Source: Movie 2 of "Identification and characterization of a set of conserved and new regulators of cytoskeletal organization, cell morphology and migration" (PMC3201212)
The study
The authors chose human genes related to hits from a Drosophila cell-shape RNAi screen. They knock each one down in human cells with pools of four siRNAs and examine cell shape, the cytoskeleton and migration.

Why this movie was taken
It is one of a set of scratch-wound movies, one per selected gene plus a non-targeting siRNA control (Movie 1). Here PC3 human prostate carcinoma cells were transfected in a 96-well plate with siRNAs against ZRANB1 (also called TRABID), a deubiquitinase previously linked to Wnt signalling. After 72 h the monolayer was scratched with a micropipette tip and washed, then filmed. Single panel, phase contrast, 10× objective, no fluorescent marker. The cell-free wound runs vertically between two cell sheets. One image every 30 min for a stated 16 h; the file has 32 frames (about 15.5 h from first to last). No clock or scale bar is visible in the first and last frames.

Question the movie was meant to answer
How do cells treated with ZRANB1 siRNA behave at the edges of a scratch wound over time, in shape, contact with neighbours and movement?

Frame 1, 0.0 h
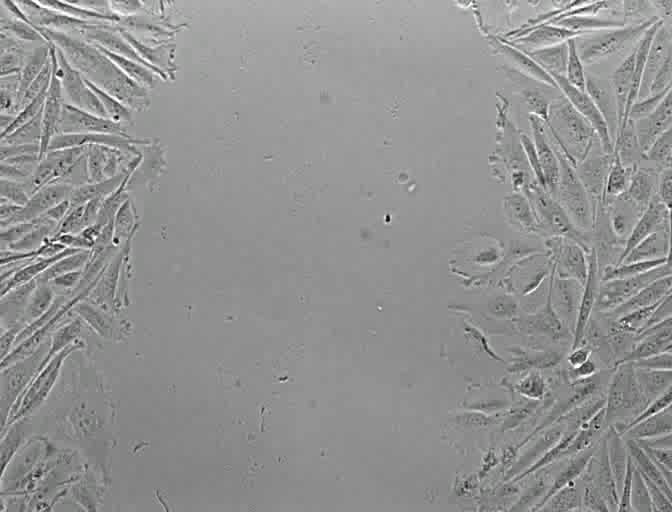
These are two sheets of PC3 cells, a metastatic prostate carcinoma line, facing each other across a strip just cleared by a pipette tip. Scratching removes neighbours and opens free substrate. In migrating cells generally, Rac- and Arp2/3-driven actin polymerisation then pushes a lamellipodium into the space, new integrin adhesions grip the substrate, and myosin contraction draws the body and rear forward. Whether cells advance together or singly depends on how well cell-cell junctions hold. ZRANB1 removes ubiquitin chains from target proteins and has been linked to Wnt signalling, so its loss could alter shape, adhesion or motility. The movie tests this after 72 h of siRNA, although knockdown itself cannot be seen here.

At this point the wound is fresh and no cell has crossed it. Behind both margins, many cells are long, narrow spindles packed side by side in locally aligned groups, which suggests a rather mesenchymal organisation; only comparison with the control can say whether ZRANB1 loss contributes. The margins are ragged. Some border cells are spread very thin, with low-contrast skirts facing the gap, while others have torn-looking edges or are compact and refractile, probably from scratch damage. One still frame cannot distinguish early protrusions from cytoplasm left stretched by the tip.

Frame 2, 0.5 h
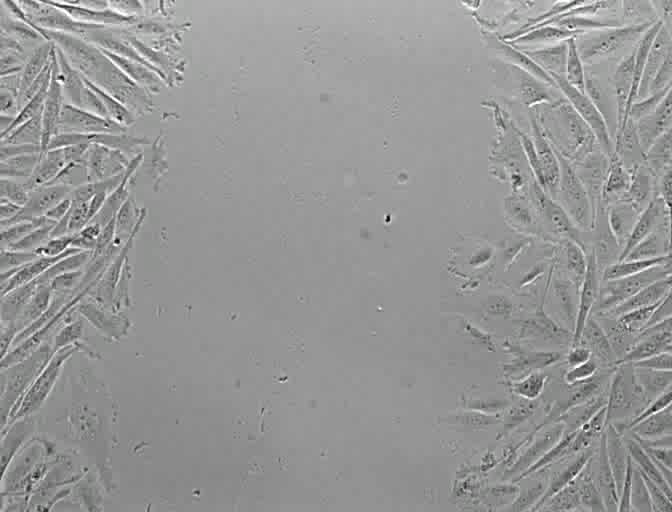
The border cells are still reorganising their damaged edges rather than migrating: both margins lie almost where they were and the gap is essentially as wide. On the right margin, the long curved rim beside an isolated flat cell has broken into shorter pieces, and the dark, bent ridge on a border cell below it has become fainter and flatter. Torn or folded cytoplasm is probably being retracted, respread or shed while cortical actin and adhesions are rebuilt. On the left, one thin skirt has become wispy and partly separated from its cell, which favours scratch-stretched cytoplasm over a new protrusion there. Nearby, a spindle cell's tip reaches slightly farther along the margin, not clearly into the gap.

Behind the borders, the spindles keep their shape and alignment. A lag before directed advance is common after scratching, so this gives no evidence yet of a ZRANB1 effect. Compression could hide very thin lamellipodia.

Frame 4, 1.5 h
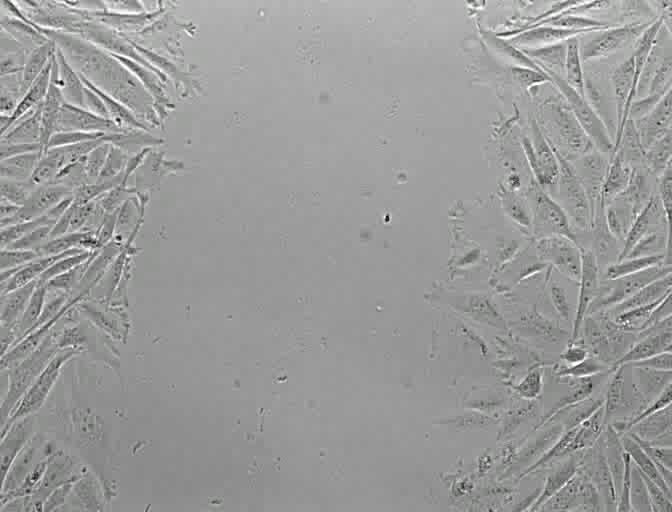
The border cells have moved from repair to active protrusion, still mostly as individuals. On the right margin, the isolated flat cell and its neighbour below push broad, thin, ruffled fronts into the gap while their nuclei shift less. A front extending ahead of the body fits actin-driven lamellipodia making new adhesions before contraction brings the rear forward, though neither actin nor adhesions are visible here. Higher on that margin, another cell sends out a faint skirt. On the left, the upper border cells extend spiky, frilled edges, and the wispy skirt I took for stretched cytoplasm now looks continuous with a cell and reaches farther out, so it was probably a live protrusion.

Behind the right margin, two compact, refractile cells have lain side by side since the scratch. The lower one is flattening into a spindle, while the upper one stays compact. They could be daughters of a division before filming or cells recovering from damage; no division was seen. Spindles deeper in the sheets largely keep their alignment, so the response is concentrated at the free edge. The gap has narrowed only locally.

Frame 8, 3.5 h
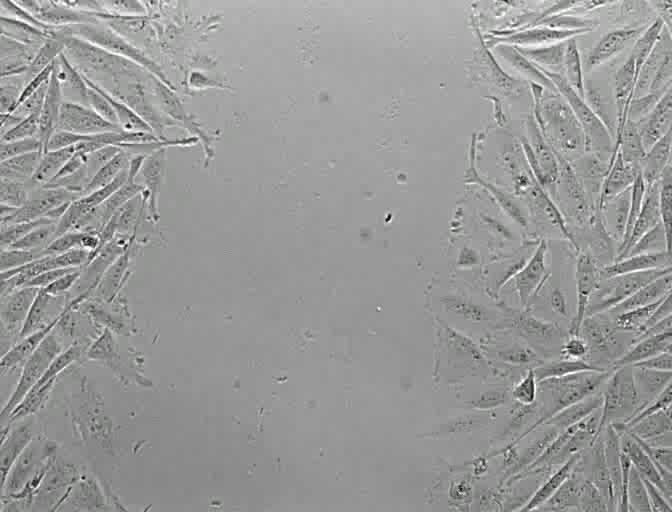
The border cells are now migrating, but unevenly and mostly as individuals. At the upper left margin, a spindle pushes a narrow process ending in a small branched tip well past its neighbours, and a compact cell with a thin forward process has emerged beside it, almost free of the sheet. Such loose advance suggests weak junctional coupling, which PC3 cells have anyway: α-catenin, which links cadherins to actin, is undetectable in this line (PMC3864842). It is therefore no sign of ZRANB1 loss.

On the right, the flat cells' outer fronts gain little net ground and broaden instead, while one nucleus moves forward behind its front. This fits lamellipodial spreading followed by myosin-driven body translocation. Higher up, a cell replaces its skirt with a long process along the margin. Behind the front, a broad cell narrows abruptly between 2.5 and 3 h into an angular shape, probably by contraction and adhesion release.

The touching pair has taken two fates. Its lower member is now a long spindle, whereas its upper member has drawn in to a sphere with radiating spikes, probably retraction fibres. A third compact cell, nearer the wound, meets the tip of that spindle and has not spread.

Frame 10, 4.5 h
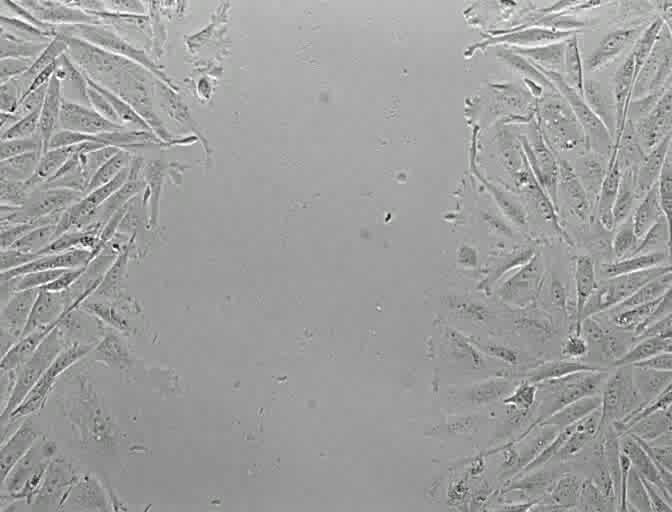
The border cells are cycling between protrusion and retraction, so much motion yields little closure. At the lower left margin, a border cell replaces its narrow arm with a broad, very thin sheet reaching farther into the gap. Most of that extension is complete by 4 h, fitting a quick burst of actin-driven spreading that new adhesions then hold. At the upper left, the compact cell loses its thin forward process and rounds up beside a frilled edge, while a cell above it spreads into the gap. The neighbouring spindle's branched tip simplifies without advancing.

On the right, the upper cell's long marginal process persists to 4 h, then is gone, probably because its adhesions failed under contraction. The angular cell that contracted earlier is broad and flat again, so that collapse was reversible. The lower compact cell is now spreading into a star shape, while the spiky one stays rounded. Frequent switching suggests short-lived polarity; any ZRANB1 contribution needs the control.

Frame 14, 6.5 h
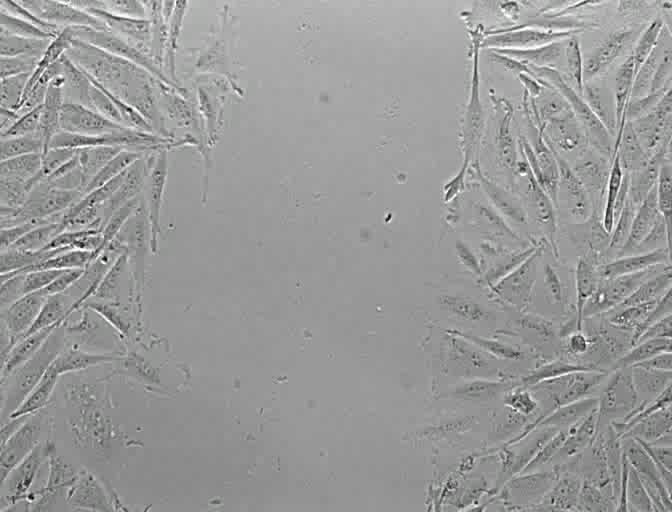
Several border cells are now polarising along the wound margin rather than across it, so they keep moving without closing the gap much. On the upper right, a flat border cell narrows into a bipolar spindle, with one end at its neighbours above and a compact, branched foot below. Its long axis probably follows tension between end adhesions, with little lamellipodium facing the gap. On the left, one spindle slides along the margin and another extends a long, thin process parallel to it, while the compact upper cell respreads.

At the lower left, the cell beneath the thin sheet contracts into an angular shape by 5.5 h, then respreads with its body farther forward, probably by myosin-driven translocation. Behind the right border, a spindle bunches into a refractile body at 5 h and re-elongates by 6 h, without clear daughters. The star-shaped cell has become compact again, so its outline at 4.5 h was not lasting spreading. Only the control can link this to ZRANB1.

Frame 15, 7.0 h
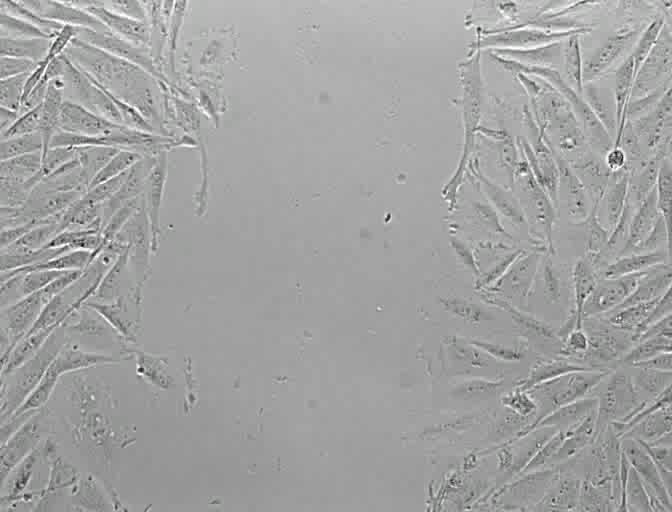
A spindle deep behind the right margin rounds up within this one interval, from a dark, thickened body into a small bright-rimmed sphere still joined to a slender process. This is the cell that bunched up at 5 h and re-elongated by 6 h, and it stayed dark and narrow until now. Mitotic rounding could be this fast, because cells generally dismantle adhesions while cortical myosin and osmotic pressure round the body. But a prior failed collapse, a dark shrunken body and no visible chromosome plate make contractile collapse or early death at least as likely.

The border cells keep repolarising along the wound. The bipolar spindle on the upper right shifts its body toward its upper neighbours, broadening its formerly thin neck and drawing out the arm to its lower foot, which stays anchored. A cell behind it swings its process around to touch its flank. At the lower left, the thin-sheeted cell condenses into a small body while its frilled front persists farther out in the gap, perhaps linked by lamella too thin to resolve. Closure barely progresses.

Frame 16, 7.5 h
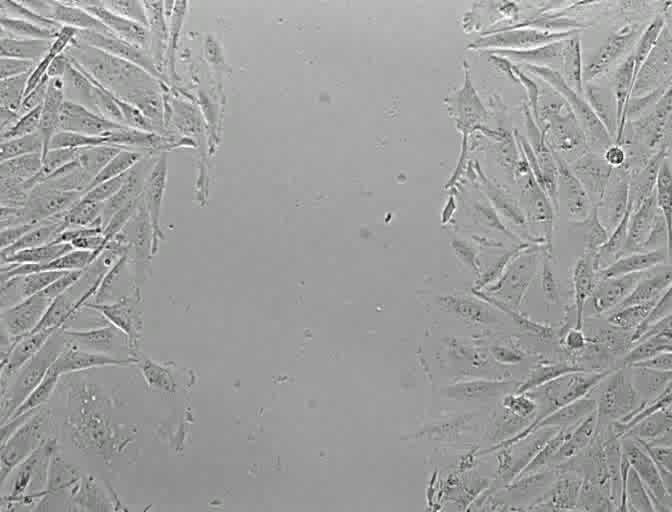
The upper-right border cell swaps its stretched, margin-parallel shape for a compact one. Its upper end has let go of the neighbours above, the body has gathered into a triangle, and a spiky edge now faces the gap. Release of end adhesions under myosin contraction, followed by fresh actin protrusion, would explain this. The lower arm has thinned to a stalk, and its foot has condensed into a dark clump that looks nearly or fully detached, so that anchorage may be failing or being left behind as a fragment.

At the lower left, a curved, frilled edge now joins the small body toward its distant front, supporting my guess of an unresolved thin lamella; the front has shifted along the gap more than across it. Upper-left border cells also elongate along the margin.

The rounded cell deep on the right stays a single sphere, compatible with mitosis, but without daughters it remains unproven. Closure hardly advances.

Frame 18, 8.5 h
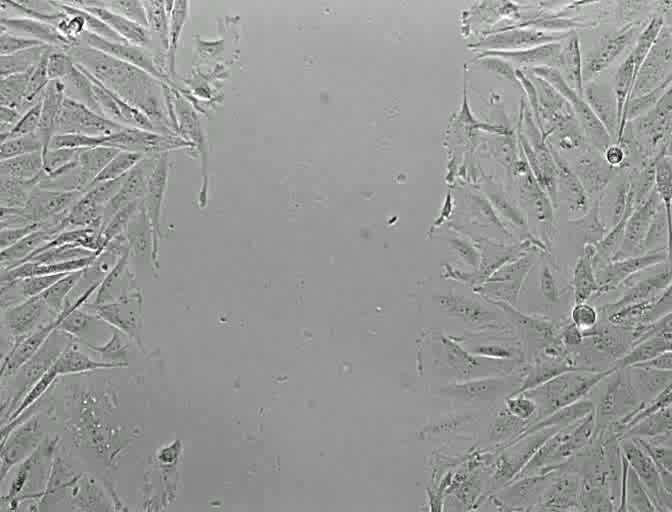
The loosest border cells are now leaving the sheet, but they run along the wound rather than across it. At the lower left, the small-bodied cell breaks from the neighbouring spindle's tip by 8 h and travels down the margin behind its thin front, body and front moving together. This confirms they are one cell and shows true translocation, probably cycles of actin protrusion and myosin-driven retraction. At the upper left, an elongated cell bunches by 8 h; by 8.5 h a broad, frilled sheet with a dark, compact body below it occupies that area, probably the same cell respread.

On the upper right, the border cell's body narrows while its thin, spiky edge spreads downward; its stalk is gone, leaving the foot apparently separate.

Deeper, an upper-left spindle that has been darkening since 6.5 h collapses by 8 h into a lobed, refractile body, probably a dying cell. On the right, a large, smooth sphere appears by 8.5 h touching the spiky cell that has stayed round for hours, and that cell turns paler. The sphere could be a blister swelling from it, or a neighbour rounding up, perhaps for mitosis. The earlier sphere, still undivided after at least 1.5 h, makes an uncomplicated mitosis less certain.

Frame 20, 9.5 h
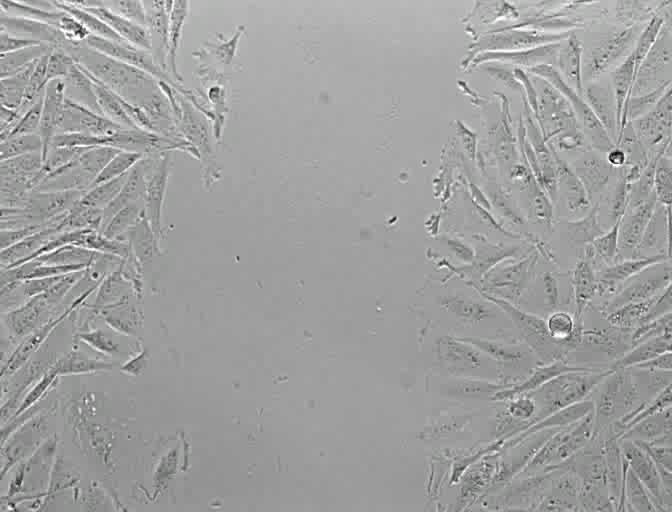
The border cells keep rebuilding their fronts without closing the wound. On the upper right, the border cell's compact triangle spreads flat by 9 h, then narrows again. The dark foot lengthens into a rod by 9 h and breaks up into ruffled tufts by 9.5 h. My suggestion of an abandoned fragment now looks doubtful: it is probably live, actin-rich edge, still joined by thin lamella or belonging to a neighbour.

At the upper left, the frilled sheet and compact body separate, so they may be two cells. The long margin-parallel process beside them shortens by 9 h, leaving a faint tip. At the lower left, the runaway cell respreads into a spindle with little net travel, while a spindle above it opens a small fan into the gap.

The first deep sphere has become small and dark, still undivided after 2.5 h, which favours condensation and death over normal mitosis. The larger sphere shifts toward the wound by 9 h, and the spiky round cell it touched is gone, leaving only a fibre on the substrate. That cell has probably let go and swollen into the sphere, or it lies hidden beneath; swelling of a cell that never spread argues against mitosis.

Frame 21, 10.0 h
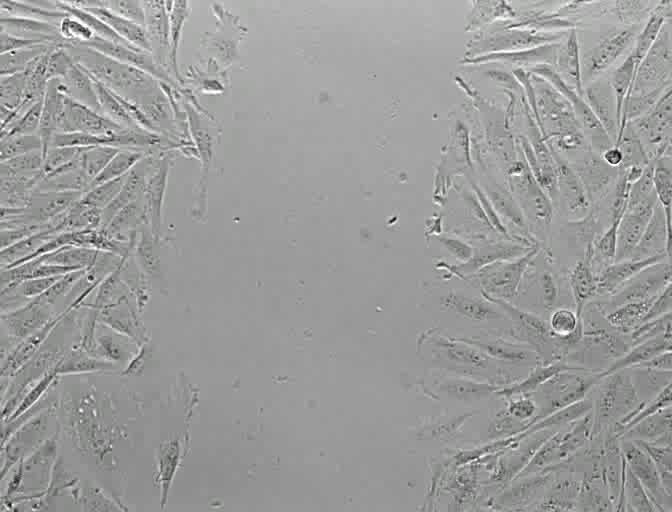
The border cells keep stretching and repolarising along the wound, so their motility again yields almost no closure. At the upper left, the faint tip I thought was left by a shortening process now sits at the end of a long, thin extension, with a granular spindle body behind it. That process was therefore renewed rather than abandoned, probably by fresh actin protrusion on new adhesions. Beside it, the compact cell pulls in its lower tail within this interval and puts out a spiky fringe toward the sheet, while the neighbour above flattens into a thin, frilled sheet. At the lower left, the runaway cell draws out both ends into a longer spindle parallel to the margin.

On the upper right, the border cell elongates, and some of the ruffled tufts merge into a continuous edge beside it, supporting live lamella rather than debris. Lower down, flat cells raise small curved ruffles facing the gap with little net advance. The large deep sphere remains undivided after 1.5 h.

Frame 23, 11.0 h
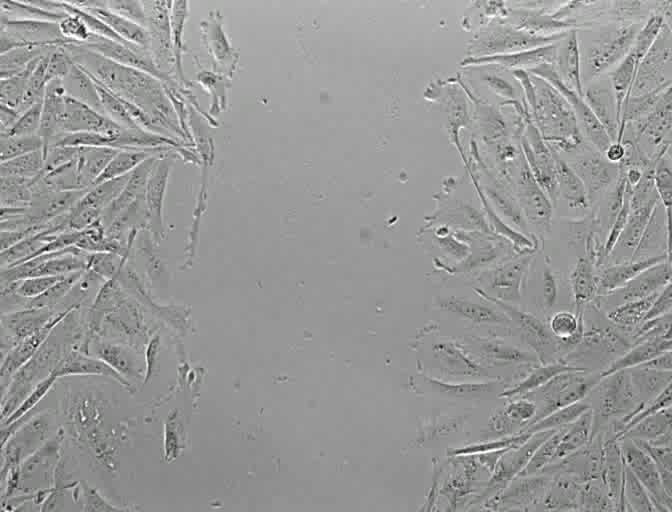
The border cells keep reversing and stretching along the wound, with one real advance across it. On the upper right, the border cell's front has swung up and outward, and by 11.0 h a ruffled edge enters the gap, fitting renewed actin protrusion. Behind it, a long thin neck runs to a thick foot inside the sheet. The foot lies where a separate spindle lay at 10.0 h, so the neck is probably that neighbour's process, drawn out while it stays attached to or overlaps the border cell's rear. The tufts stay behind around a flat cell, so they probably belonged to that neighbour.

At the lower left, the runaway cell loses its lower tail by 10.5 h and moves back up the margin behind a frilled front, which suggests short-lived polarity. Above it, a cell spreads a thin fan into the gap between 10.5 and 11.0 h. The margin-parallel process at the upper left lengthens steadily, consistent with continued protrusion.

The large deep sphere is still undivided after 2.5 h, so mitotic delay or a non-mitotic cause becomes more plausible.

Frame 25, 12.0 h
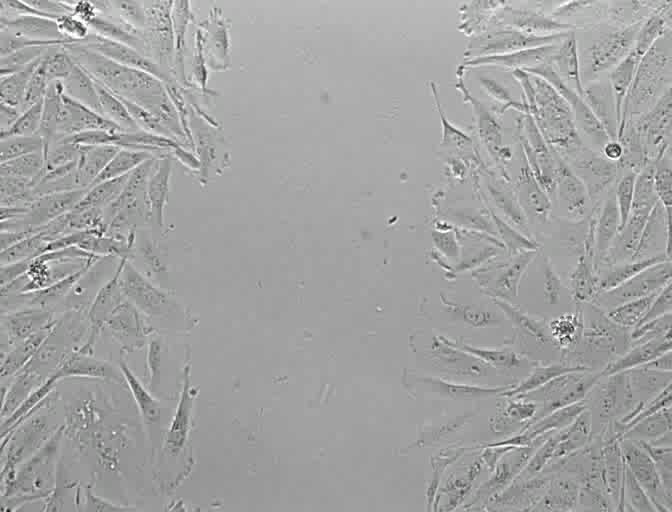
Cell death is now unmistakable. By 11.5 h the large deep sphere on the right, undivided for about three hours, erupts into a cluster of blebs, and it stays that way at 12.0 h. This fits apoptosis, in which caspase-activated ROCK generally drives actomyosin contraction and blebbing, and makes normal mitosis unlikely; death after mitotic arrest remains possible. At the upper left, a second cluster joins the body that has been lobed and refractile since 8 h, and another appears among left-hand spindles by 12.0 h. None of this shows that ZRANB1 siRNA causes death, because a few cells commonly die in scratched, transfected cultures.

Border cells keep switching polarity. At the upper left, the margin-parallel process persists to 11.5 h, then disappears as a broad, ragged sheet spreads at its base. On the upper right, the long neck breaks by 11.5 h and leaves the spindle behind in its place. By 12.0 h the border cell's front has probably collapsed to a thin process on a small triangular body, so that advance was not consolidated. The lower-left runaway cell gathers behind its frilled front, then becomes a spindle with a pointed upper end and a faint lower skirt, suggesting another reversal.

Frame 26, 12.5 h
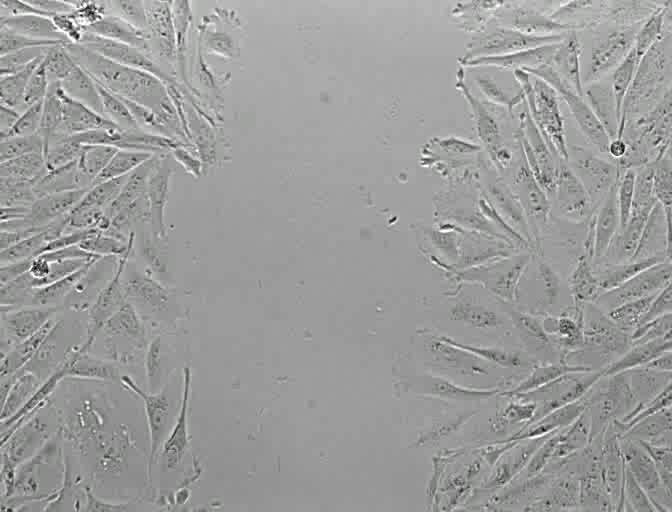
The upper-right border cell turns its polarity back across the wound. Its thin, margin-parallel process is gone, and the small triangular body now lies lengthwise toward the gap behind a broad, ruffled fan. Process retraction with renewed Rac/Arp2/3-driven protrusion would probably explain this, and the nearby tufts may have joined the new front. Just behind the border, a triangular cell narrows into a club-ended spindle, probably by contraction. At the upper left, the ragged sheet spreads farther into the gap around a flattened body. The lower-left runaway cell sharpens into a spindle as its skirt gives way to a curled tail, while its neighbour draws out a long lower process.

The dying cells move beyond blebbing: the right-hand cluster condenses into a dark body beside a smooth, swollen bleb, and the left-hand cluster also compacts. This supports apoptosis, with the large bleb perhaps marking failing membrane control. The small deep sphere persists undivided.

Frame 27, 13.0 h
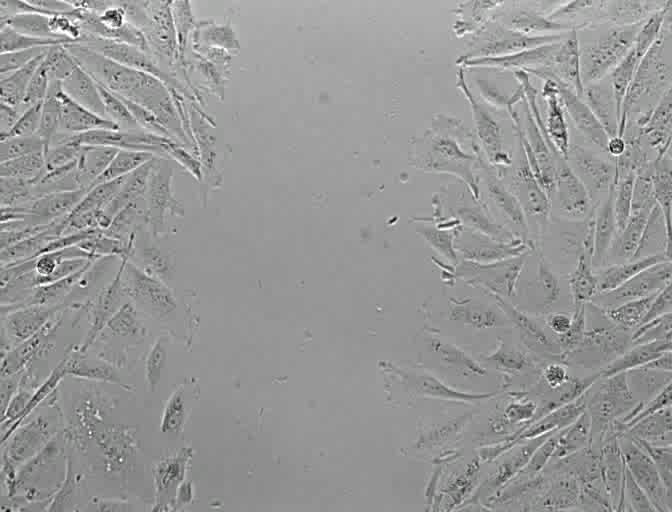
The two loose cells at the lower left abandon their stretched shapes within this interval. Both long processes are gone, leaving two compact bodies, the upper with a thin fringe toward the gap and the lower with a ruffled edge; I cannot tell which was the runaway. Adhesion release at the process tips, followed by contraction and renewed actin protrusion, probably explains this. Just above, a border cell pushes a faint ruffled lamella farther into the wound.

On the upper right, the border cell keeps its new direction: its fan broadens and advances as a thin sheet while the rear draws into a tail inside the border. Lower on that margin, a flat cell's ruffled front also gains ground.

Behind the right border, a spindle collapses into a granular sphere, whose bumpy outline suggests blebbing more than mitosis. The nearby dying cell loses its swollen bleb and becomes one dark sphere, and the left-hand cluster also rounds up. The bleb was therefore reabsorbed or shed, so it was weak evidence of membrane failure.

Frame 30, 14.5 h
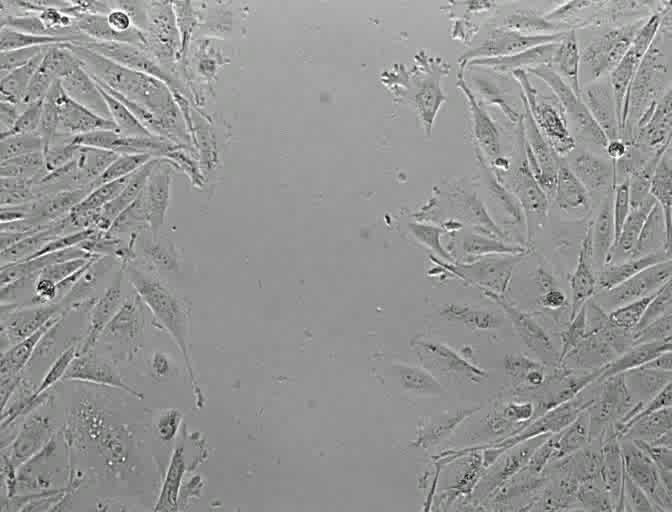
The upper-right border cell now leaves the sheet completely. Its tail releases by 13.5 h and it swings its front up the wound. By 14.0 h it touches its neighbour only at a corner, and by 14.5 h it stands alone with a fan of ruffled, finger-like lobes ahead of a tapering rear. Adhesion and junction failure under myosin pull, with continued actin protrusion, would explain this. The direction across the wound I reported was therefore brief.

Lower on that margin, the flat cell lets go of its long tail by 13.5 h and its body shifts forward, but its ruffled front fades, so little ground is gained. On the left, a border cell's lamella narrows into a long process parallel to the margin, and the loose cell below rounds up.

Behind the right border, the granular sphere shrinks into a small dark body by 13.5 h, which favours death. A granular spindle above collapses by 13.5 h but re-elongates by 14.5 h, so not every collapse is fatal.

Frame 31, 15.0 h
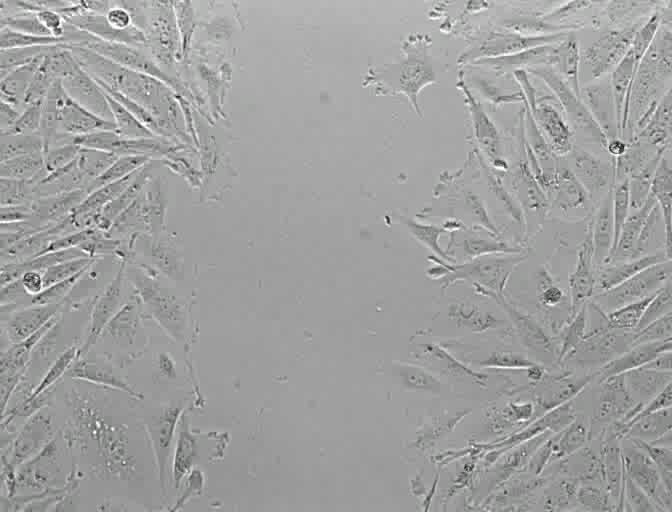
The escaped upper-right cell is now truly migrating alone, but with two competing fronts. Its body and tapered rear move together up the wound and slightly into it. The finger-like lobes resolve into a main fan with a ruffled rim leading along the wound and a smaller lobed front reaching into the gap. Coordinated front and rear movement fits actin protrusion coupled to myosin-driven rear release, though two fronts mean its polarity is not settled. Below it, a flat border cell also raises a wider ruffled front toward the gap.

On the left, the border cell that had narrowed into a long, margin-parallel process flattens again: its sharp outline fades and a faint edge appears along the gap, while the process tip stays put. Lamella probably respread from a held anchorage. The rounded loose cell below re-elongates into a spindle, so its rounding was reversible, and its neighbour pushes a ruffled lobe farther into the wound. At the upper left, a frilled cell stretches along the margin.

The dark spheres among both sheets remain undivided. The gap stays wide open; linking this to ZRANB1 still needs the control.

